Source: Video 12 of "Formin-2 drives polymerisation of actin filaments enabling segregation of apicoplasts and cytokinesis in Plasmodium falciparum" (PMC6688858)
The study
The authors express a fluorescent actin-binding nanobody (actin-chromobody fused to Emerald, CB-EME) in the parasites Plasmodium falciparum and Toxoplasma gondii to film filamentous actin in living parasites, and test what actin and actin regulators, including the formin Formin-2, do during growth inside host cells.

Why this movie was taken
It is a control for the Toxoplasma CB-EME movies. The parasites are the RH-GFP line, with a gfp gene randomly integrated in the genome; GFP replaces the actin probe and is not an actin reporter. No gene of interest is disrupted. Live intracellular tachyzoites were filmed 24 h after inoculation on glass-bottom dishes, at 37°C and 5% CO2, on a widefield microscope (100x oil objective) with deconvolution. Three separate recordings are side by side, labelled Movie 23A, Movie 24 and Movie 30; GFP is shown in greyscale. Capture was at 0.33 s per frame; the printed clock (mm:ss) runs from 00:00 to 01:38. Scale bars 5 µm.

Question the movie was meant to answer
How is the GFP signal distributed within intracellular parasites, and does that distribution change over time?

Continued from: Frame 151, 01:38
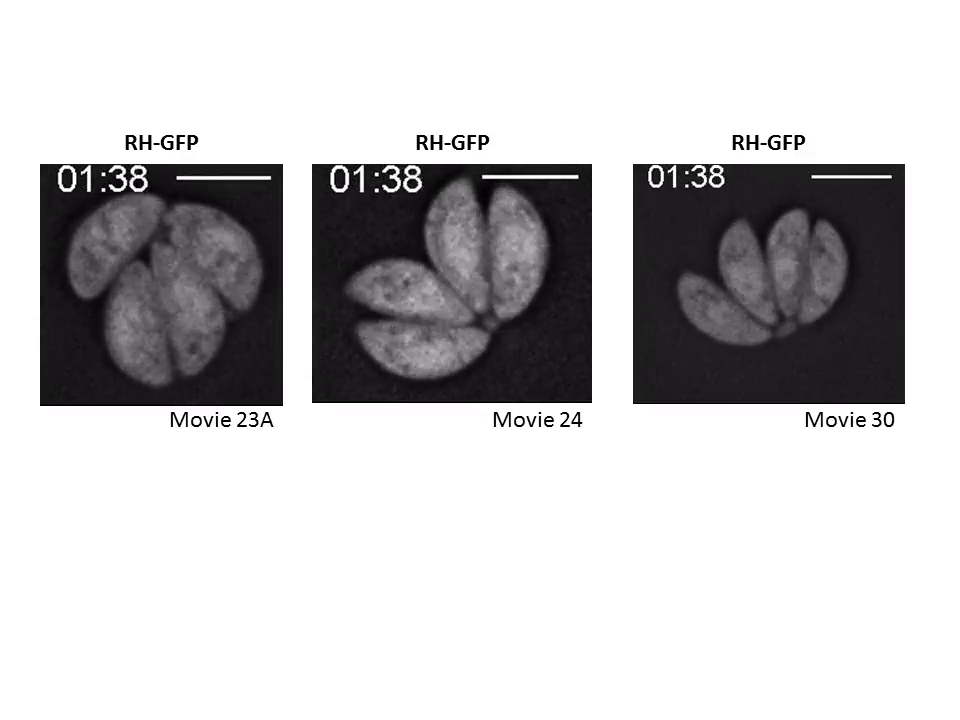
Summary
Each recording shows four *Toxoplasma* tachyzoites, probably two divisions from one founder, joined basally around a small residual body. Free GFP binds no known structure, so it maps the space open to it: cytoplasm and probably nucleus, with organelles left dark. From 00:00 to 01:38 none glides, visibly buds or egresses, as expected over such a short time; GFP does not mark the daughter scaffold, so early buds could be missed.

GFP fills all twelve cells throughout and fades by about 45% with no loss of filled area, probably by bleaching. All four nuclei in Movie 30 show one round dark spot, probably the nucleolus, from the first frame. The larger dark spot near the apical end of Movie 23A's lower right parasite also lasts the whole movie, moving less than about 0.5 µm; only its sharpness changes.

The slowest change is at the basal junctions. In Movie 23A the lower pair slips by about half a micrometre, opening a dark gap from about 00:46 to 01:20 that then stays. In Movie 30 the residual-body knob goes from round to elongated. Tilt or passive settling could explain both.

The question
GFP is spread through the whole parasite, brighter in the nucleus and weaker in discrete patches. It forms no filaments within or between siblings, and no lasting accumulation appears, in any recording from start to end. The comparison supports this: in the same study's actin-knockout movie (Video 10), CB-EME marks bright strands in a parasite group with actin and is diffuse in those without. The bright linear structure in RH-GFP is about as weak as in the actin knockouts, and less than half that of the actin-containing parasites.

Change over time: overall brightness falls and fine texture flickers, but the large-scale distribution is stable. Tracked dark spots mostly wander a few tenths of a micrometre. Brief vesicle runs cannot be ruled out: in other work they reach about 0.9 µm/s over 1.6 µm (PMC7880465), which would span only about three displayed frames, and GFP does not label vesicles. Patchiness or flicker with the actin probe would not by itself indicate F-actin.

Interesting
1. GFP probably enters the nucleus, and the single dark spot in each bright zone of Movie 30 is probably the nucleolus, which stains of the tachyzoite nucleus also leave dark (PMC3068996). I am confident about the nuclei and fairly confident about the nucleoli. A DNA dye plus a nucleolar marker, imaged in z-stacks, would test both.

2. The basal knobs contain GFP and, in the second half, lose it faster than the parasites do: relative to the cells, from roughly equal to about 0.7 in Movie 30, and from about 0.8 to 0.6 in Movie 24. Uniform bleaching alone would not do this; leaving focus, deformation, or bleaching of an isolated compartment could. In other work, wild-type siblings refill a bleached neighbour within about 20-60 s through the residual body (PMC5375643, PMC5477499), so the knob is probably continuous with the cells. Bleaching one parasite here, including one of Movie 23A's slipping pair, would show whether they are still connected.

3. Dark compartments sit between the nucleus and apical end in Movie 23A's lower right parasite (roughly 0.7 µm, whole movie) and Movie 24's upper parasite of the left pair (two or three spots, clear from 01:08 to the end). Rhoptry bulbs or a vacuole are candidates. The lysosome-like vacuole averages about 0.4 µm in wild-type parasites soon after invasion (PMC6553793), smaller than the Movie 23A spot, and rhoptries rearrange continually in other live imaging (PMC7880465), so neither fits neatly. I am confident they are real, not of their identity. Organelle markers with fast z-stacks, with and without actin disruption, would identify them and test anchoring.

